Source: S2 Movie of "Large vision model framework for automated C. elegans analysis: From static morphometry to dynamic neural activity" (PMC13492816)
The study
The authors build Python pipelines that use general-purpose image segmentation models (SAM, SAM2) to outline C. elegans in images and videos, then measure body shape, movement or neural activity from the outlines.

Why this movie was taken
It is the example for single-worm crawling. One wild-type (N2) young adult crawls freely on an agar plate with food, filmed in wide field so that it fills little of the view. No fluorescent marker. Main image: original recording at half resolution, with dots marking the worm's path. Top-left inset: the computed worm mask. Bottom-left label: frame number and movement class (forward, backward or stationary); label and dots are coloured by class (blue is forward, grey is stationary). Upper plot: head bend angle in degrees (0 is straight; sign gives side, dorsal/ventral unknown; orange dots are detected peaks and troughs). Lower plot: speed (positive forward, negative backward; shaded band is stationary). 10 frames per second, 1 min. No scale bar.

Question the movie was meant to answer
How do the worm's posture, head bending, direction and speed change over the recording, and does the mask follow the worm?

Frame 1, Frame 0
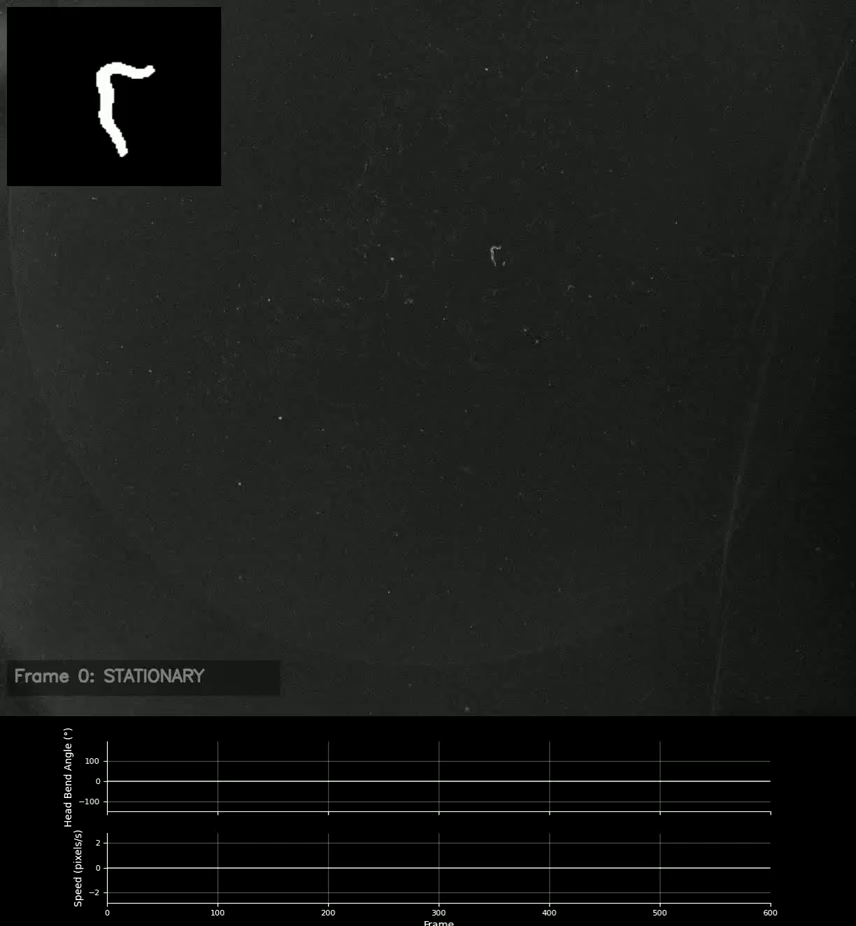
The system is one wild-type young adult *C. elegans*, whose undulating body wave turns muscle contraction into crawling. Known anatomy: four strips of body-wall muscle run along the dorsal and ventral sides. Excitatory cholinergic motor neurons contract one side while GABAergic neurons relax the other, so the body bends. Head circuits start bends that pass tailward in forward crawling, helped by motor neurons that sense the bend ahead; in reversal the wave runs from tail to head. Command interneurons bias the choice (AVB forward, AVA backward), and food typically slows the worm and favours dwelling. The recording tests how head bending, direction and speed unfold over a minute, and whether the mask keeps up.

The worm now holds a bent posture: one deep, nearly right-angled bend with a shallow opposite curve toward the shorter arm's tip, as expected if muscle is shortened on opposite sides at different body levels. That fits a crawling wave caught mid-cycle or a turn; one frame cannot separate them, nor show which end is the head. The mask matches the small animal's hooked outline. The "stationary" label is probably a starting default, since speed needs displacement and both plots are still empty.

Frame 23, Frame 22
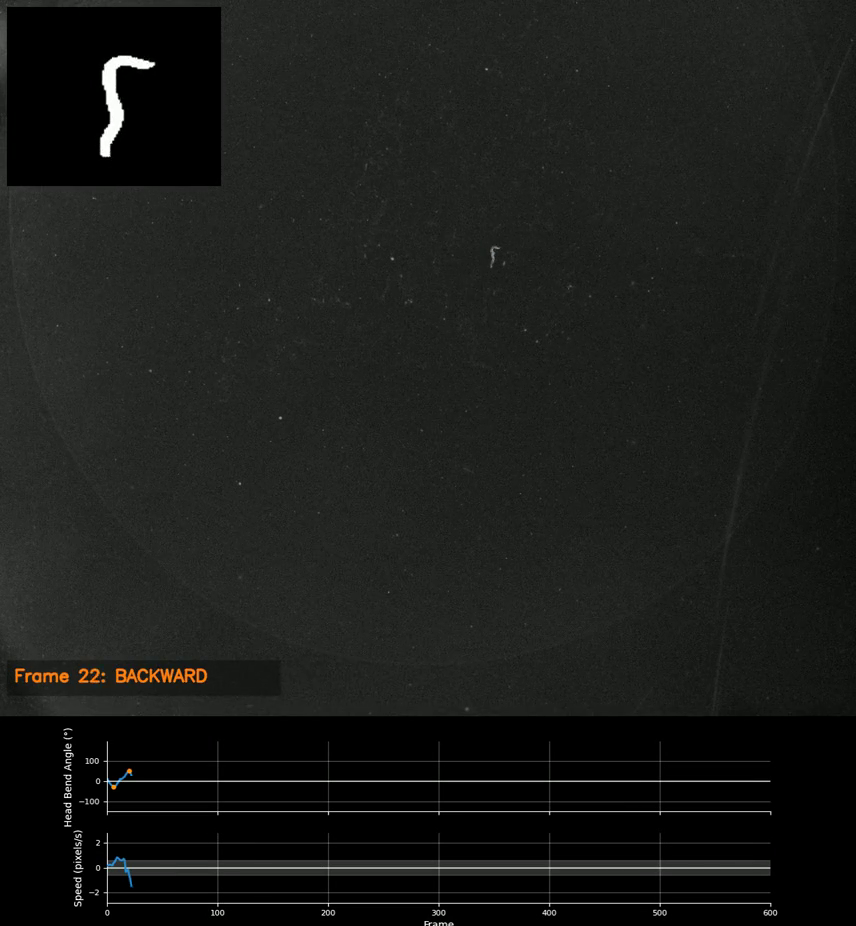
The worm sweeps its head from one side to the other while its body barely travels, then appears to be starting a reversal. The free end of the long arm curls to one side, straightens, then hooks weakly the other way, in step with the bend angle (about −25° near frame 6, +50° near frame 20). That end is therefore the head, and the opposite end's tapered tip looks like a tail.

The first head curl becomes a bend that shifts away from the snout as the head straightens, consistent with the tailward wave of forward crawling. Alternating dorsal and ventral muscle contraction, probably driven by head motor neurons such as SMD and RMD, would produce it. Half a cycle takes roughly 1.4 s, a slow rhythm plausible on food.

Speed rises just above the stationary band, then falls to about −1.5 pixels/s. A shift toward AVA-driven backing is possible, but so little displacement could also reflect posture change. The mask follows the bends.

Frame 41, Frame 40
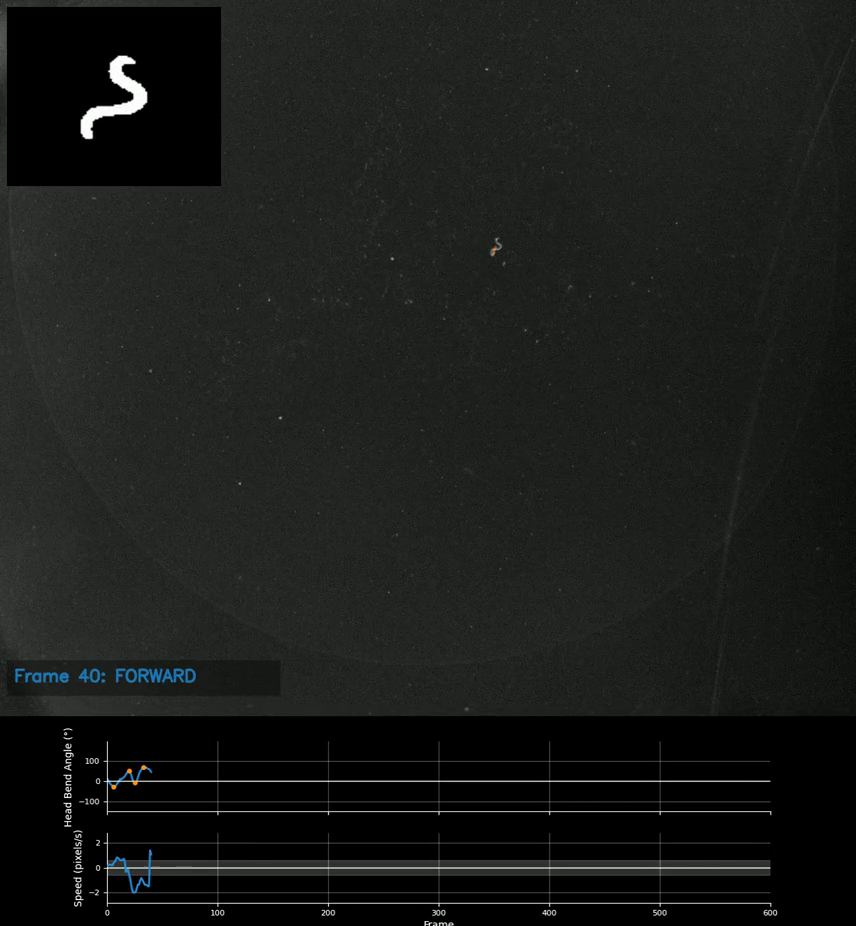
The worm reverses: it backs up tail first, covering about 0.3 body lengths in 2 s, while new deep bends start at the tail and run toward the head. The tapered tail end first curls to one side and that curl moves into mid-body by frame 40, while an opposite curve forms behind it at the tip. Older bends run off the other end, so the nearly straight long arm has become an S, as expected when dorsal and ventral muscles contract alternately and out of phase along the body.

Bends now travel in the opposite direction to the slow tailward wave seen before frame 19, which supports the head assignment I made then. Activity has probably shifted from AVB and B-type to AVA and A-type motor neurons; neither is imaged. The head angle's rise to about +70° near frame 33 is partly this headward wave arriving, not only active head bending.

Speed jumps from about −1.4 to +1.3 pixels/s near frame 40, yet the wave and the body still move backward, only more slowly. The head angle trace runs on smoothly and keeps following the same end, so a head–tail swap is unlikely. The "forward" label is probably a sign error in the speed calculation, not a behavioural switch.

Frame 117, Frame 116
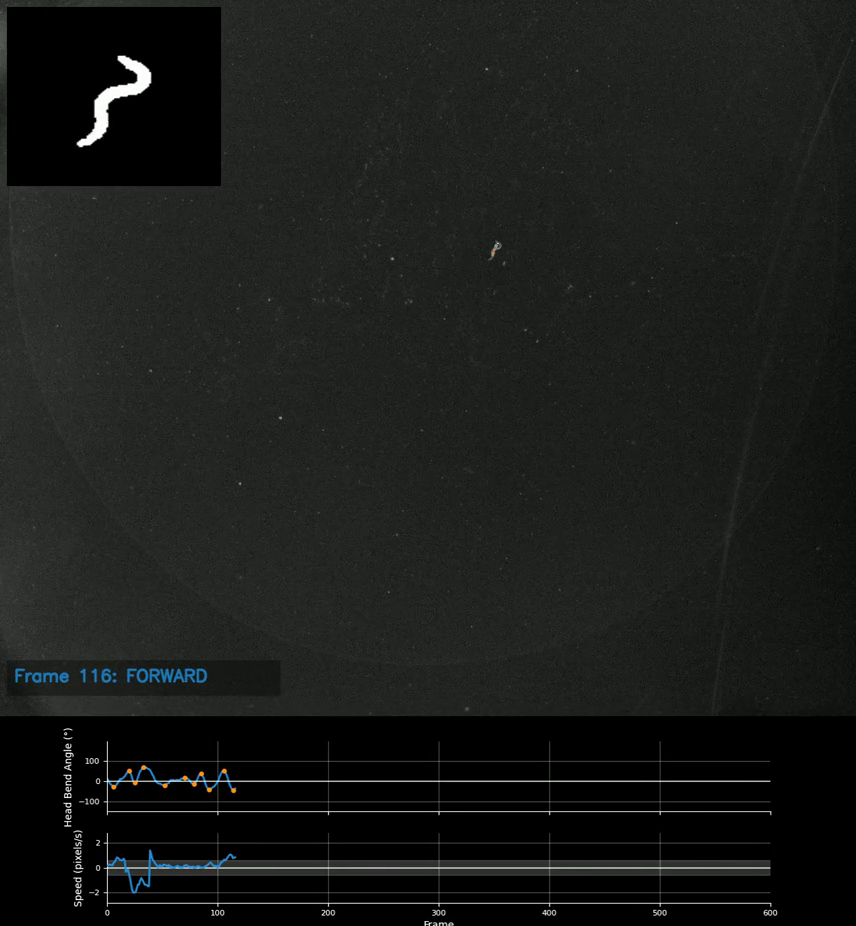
The worm stops crawling for about 6 s, first almost completely and then with its head swinging, before it sets off forward. From about frame 43 to 104 its mid-body and tail hold nearly the same S. The head uncurls by about 50 and then only drifts, from about −20° to +18°, until about 74. After that it swings with growing size: about −14° (79), +38° (85), −43° (93) and +51° (106). Bending confined to one end of a still body fits head casting, so this end is very probably the head and the earlier travel was a true reversal.

The pause therefore has a quiet phase and a head-casting phase. Drive to the body motor neurons is probably too low or too balanced to propel the worm throughout, while head circuits become active again about 3 s before the body does. In other work, SMD neurons drive head casts that die out before mid-body, and SMD and B-type neurons can oscillate independently (PMC7014571).

From about 104 the held bends start moving tailward, and by 116 speed has left the stationary band. This probably reflects renewed AVB and B-type drive, with proprioception passing head bends backward.

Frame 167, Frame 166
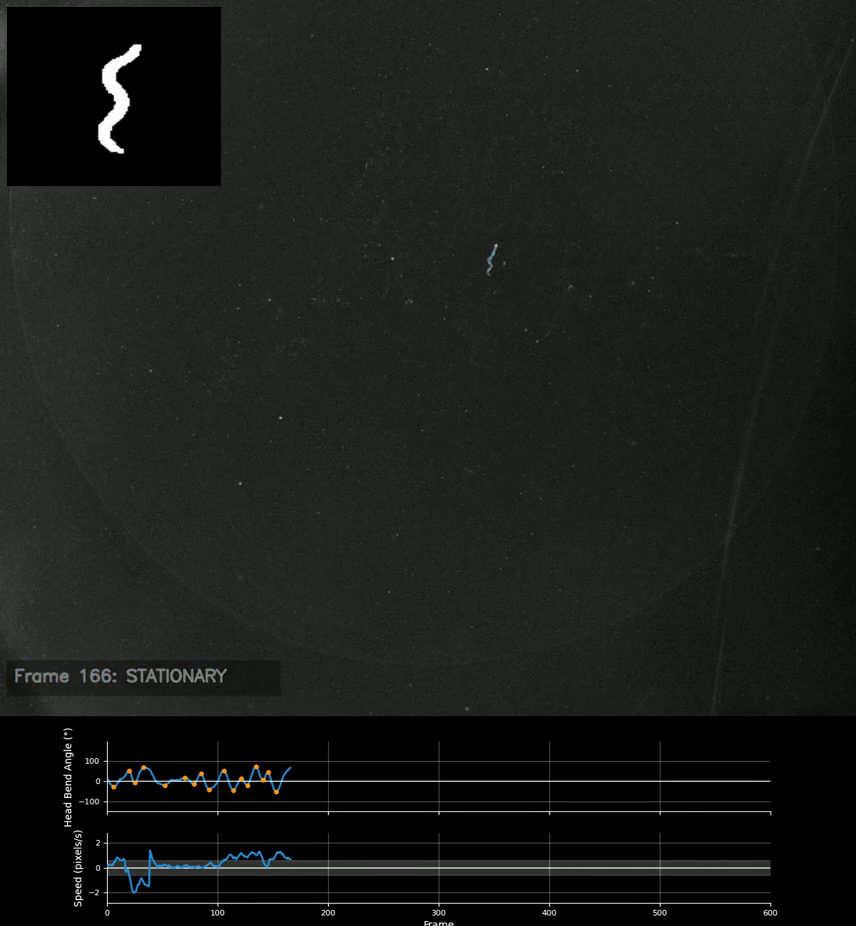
The worm keeps crawling forward, slowly, at about 0.1 body lengths per second, by sending its large head bends down its body. The end that swung during the pause now leads. The bend made by the +70° swing near frame 135 reaches the neck by 139, waits there until about 147, and reaches mid-body by about 154; the opposite bend from the −50° swing (153) follows it, leaving alternating curves along the body by 166. This supports the head assignment.

Large head swings (about −45°, +70°, −50°, +65°) take roughly 1.5–2 s each, with smaller, quicker swings between them. The small swings of 121–127 and 138–144 bend only the front of the head and fade before the neck, so they are probably head casts laid over the slower crawling bends. In other studies SMD neurons drive such casts, which are commonest when the crawling cycle is slow (PMC7014571).

Near frame 145 the head swings back without crossing the midline, the body wave slows and speed falls almost to zero, then recovers to about 1.2 pixels/s. Forward drive probably faltered briefly without an AVA-driven reversal. At 166 speed sits near the band's edge, so "stationary" marks slowing at a threshold; the wave is still advancing.

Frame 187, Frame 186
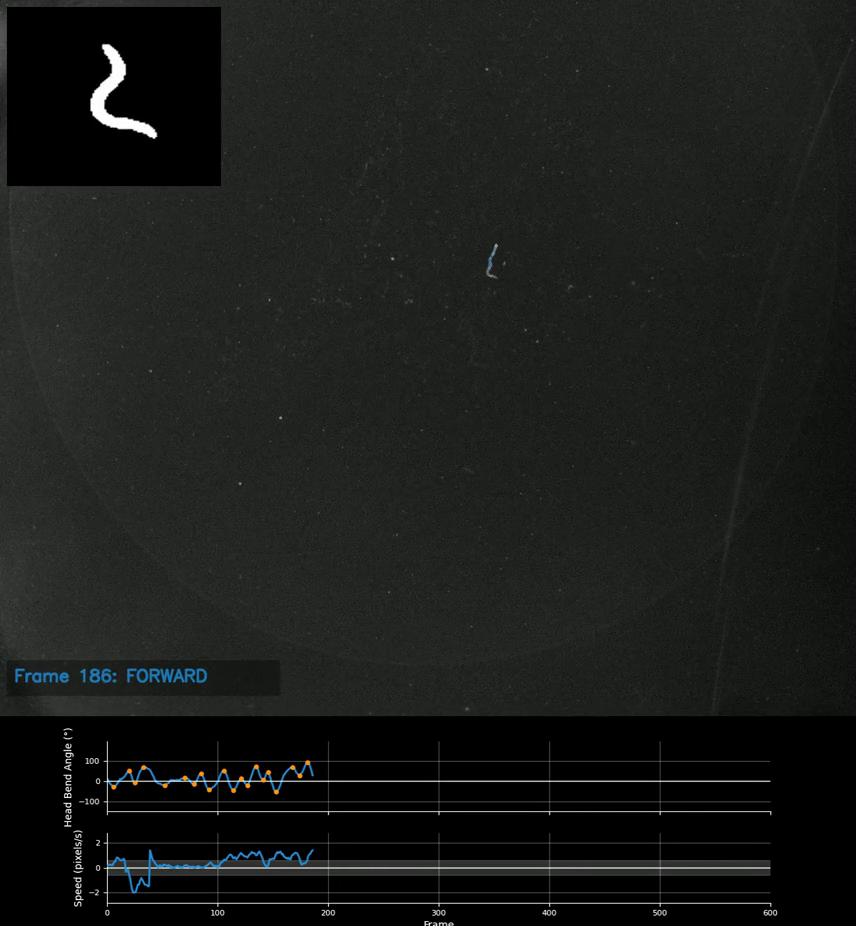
The worm steers into a sharp turn by bending its head repeatedly to the same side instead of alternating. The head angle peaks near +65° around frame 168, relaxes to about +25° without crossing zero, then swings deeper to about +90° near 181. The head and neck swing away from the old heading, the deep bend reaches mid-body, and by 186 the front of the worm lies at a steep angle to the body behind. The snout already tips the other way as the angle falls toward +30°, so alternation is probably resuming.

A one-sided bias in head and neck motor neurons, perhaps SMD and SMB, would favour muscle contraction on one side. No reversal precedes this bend and the head does not approach the tail, so it looks like forward steering rather than an omega turn.

Speed dips to about 0.3 pixels/s near 177–180, then climbs to roughly 1.4. The head keeps bending during this "stationary" spell, so the dip probably reflects weaker thrust or reorientation, not a full pause.

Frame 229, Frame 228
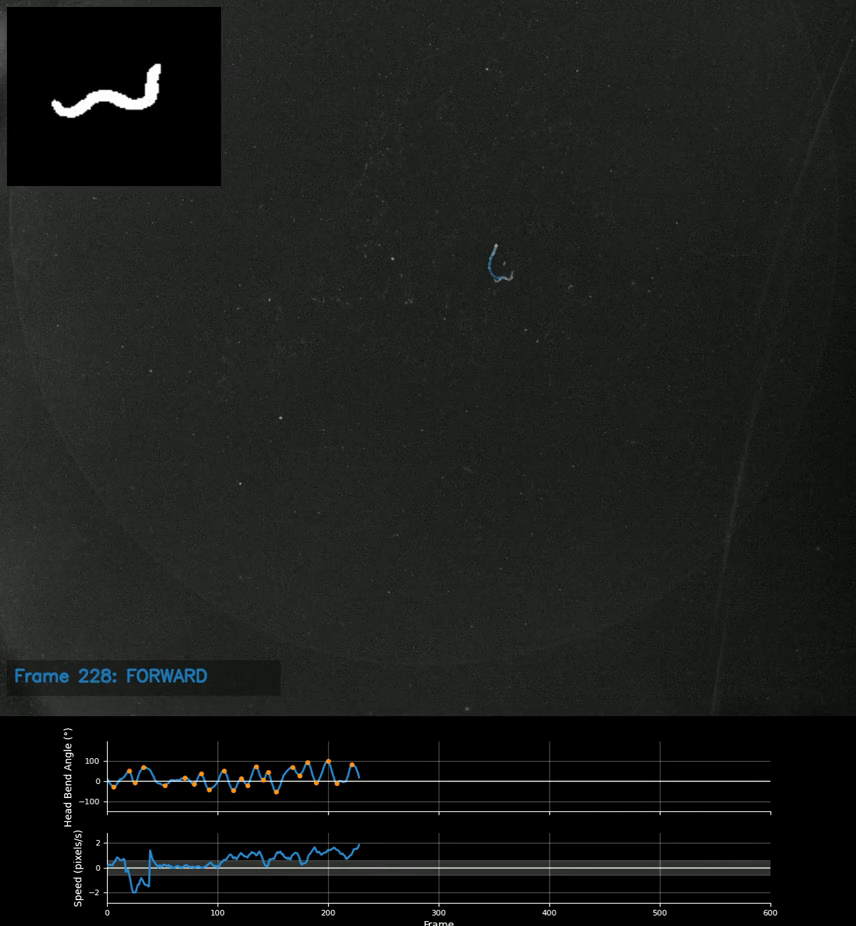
The worm is now crawling forward steadily and faster along a curve, because its head rhythm is strongly biased to one side. Bend angle peaks near +90°, +100° and +85° about 2 s apart, but the swings between them reach only about −10°. The head bend seen near frame 201 passes through mid-body to near the tail by 228, while the snout forms another deep bend the same way. Alternation has therefore resumed in timing but not in amplitude, which refines my last note.

The body axis and path both curve toward the favoured side, so the offset is probably real steering. A sustained dorsal–ventral imbalance in head and neck motor neurons, perhaps SMB and SMD, could add this bias to the rhythm. In other studies worms curve this way along chemical gradients; here the cause is unknown.

Speed dips to about 0.8 near frame 217, then reaches about 1.9 pixels/s, the fastest forward value so far, consistent with stronger AVB and B-type drive.

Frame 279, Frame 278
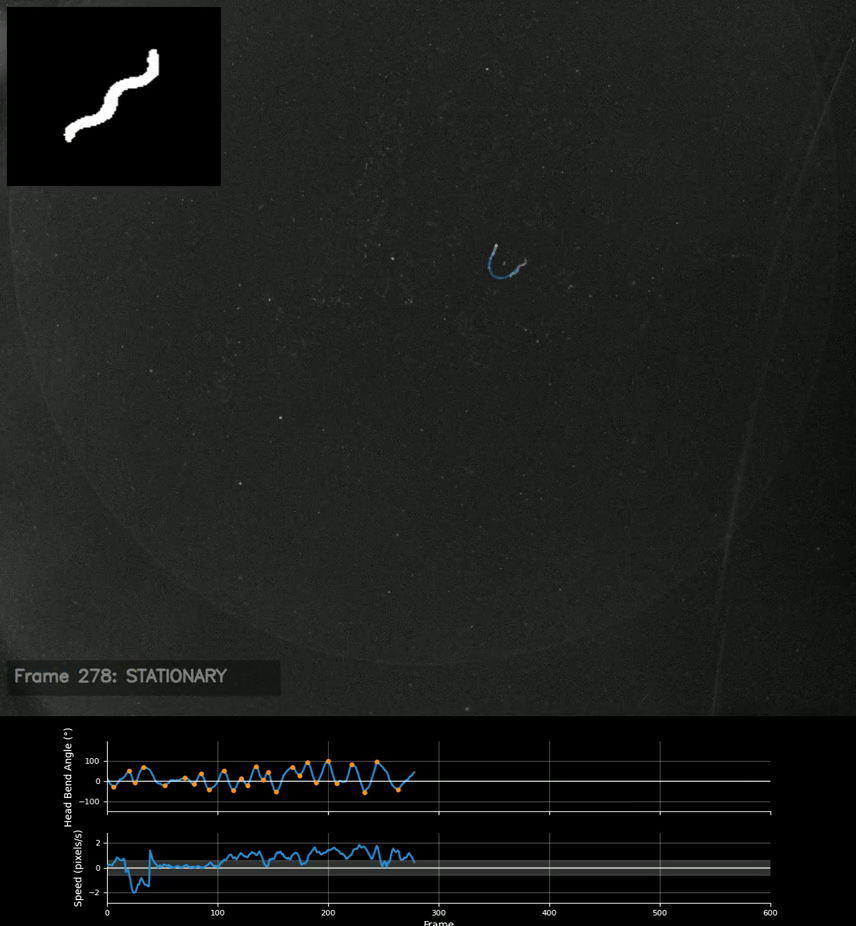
The worm keeps crawling forward but steers less strongly, because its head now swings well past the midline on both sides. Head bend runs from about −55° (near frame 233) to +95° (244), −45° (263) and back to about +40° by 278. The earlier one-sided bias has weakened but not gone. A smaller dorsal–ventral imbalance in head and neck motor neurons, perhaps SMB and SMD, would explain this. The rear body swings into line behind the front, leaving a regular S along a straighter heading.

Forward thrust is less steady. Just after the snout hooks deeply near frame 246, speed falls from about 1.7 to near zero around 249–253; the head uncurls while the bends behind barely advance. The wave then resumes, and speed recovers to about 1.5 pixels/s. AVB/B-type drive probably faltered, although the sharp head bend may also have reduced thrust. No reversal follows. At 278 "stationary" again marks slowing near the threshold, with the head still bending.

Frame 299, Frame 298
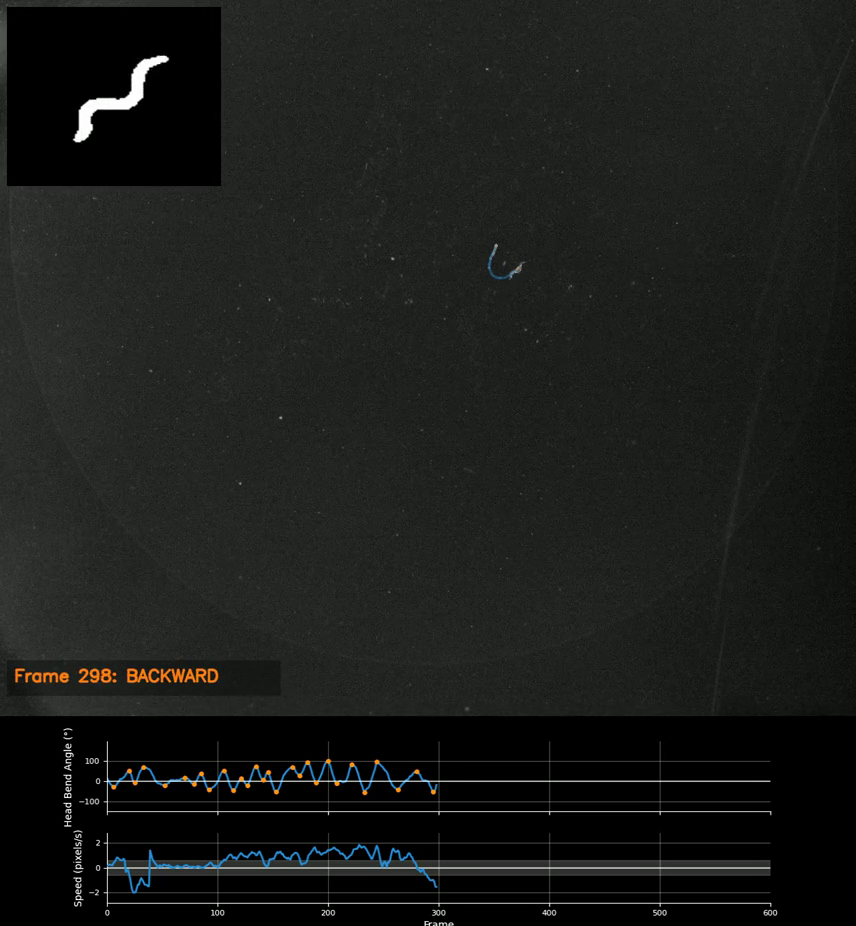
The worm reverses. Forward crawling runs down, speed crosses zero around frames 283–286, and backing reaches about −1.5 pixels/s by 298. The slowing at 278 was therefore the start of this switch, not just another dip. The body wave confirms it: the shallow bend at the tail tip deepens and moves inward, the mid-body bends shift toward the head, and the old neck bend runs off the snout.

The head's change from about +45° (near 280) to −55° (near 296) is thus probably largely the headward wave arriving, rather than a foraging swing. The wave and speed reverse together, which strengthens the head assignment.

Activity has probably shifted from AVB and B-type to AVA and A-type motor neurons. The slowdown takes a second or so rather than being abrupt, and no trigger is visible, so a spontaneous reversal is likely. In other studies RIM tyramine suppresses head movements during escape reversals; this movie cannot test that. No turn has followed yet.

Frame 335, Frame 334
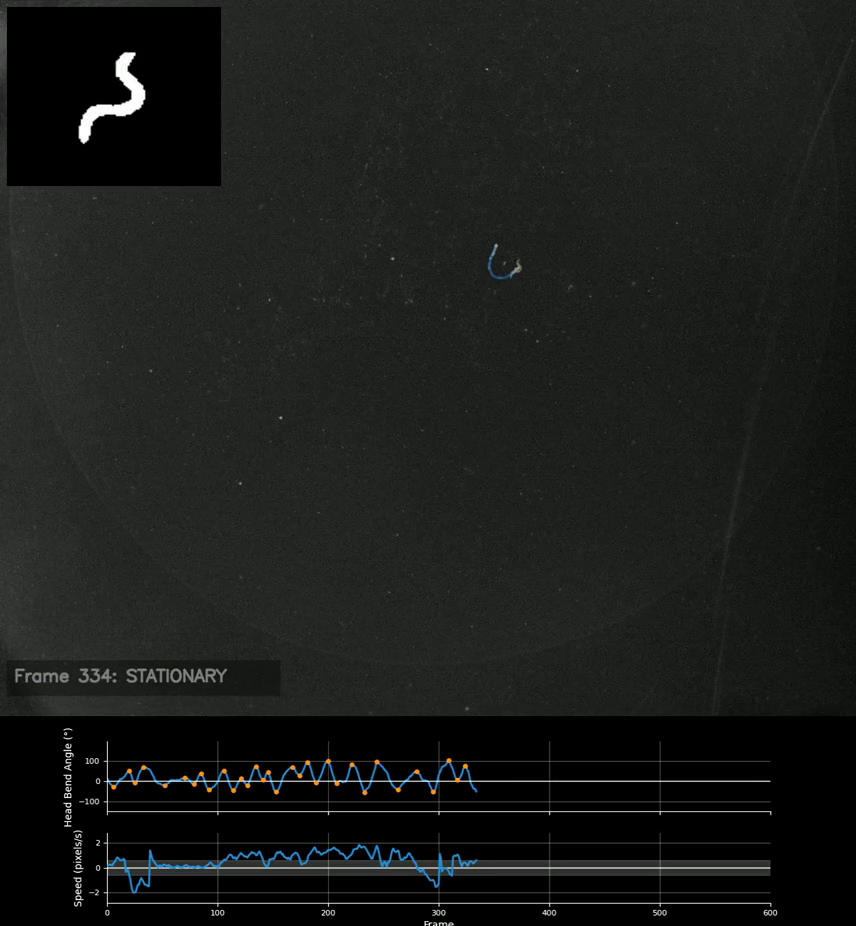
The worm ends its short reversal and re-aims its front end with a deep head bend. Backing covers only about 0.2 body lengths and stops near frame 305, when the headward bends and the flexed tail tip reach their turning point; from then on the bends run tailward. Head angle swings from about −55° (near 296) to +105° (309), relaxes almost to zero (317), and returns to about +75° (324). The deep bend moves from the neck into the anterior body, leaving the front third pointing well away from the old heading. By 334 the snout tips the other way (about −55°), starting a new alternating wave.

The recovery is not smooth. Near 321–326 the body wave stalls and even slips slightly headward, in step with the second head bend to the same side, before slow forward crawling resumes.

AVA/A-type drive probably yields to AVB/B-type drive, weakly at first. In other work SMD activity peaks at this transition and scales with the size of the turn (PMC7014571). Because the head stays far from the tail, this is a reversal-coupled turn, not an omega.

The jump to about +1.1 pixels/s near 301 comes while the body is still backing, so it is probably a sign error. "Stationary" hides slow forward recovery near 0.5 pixels/s.

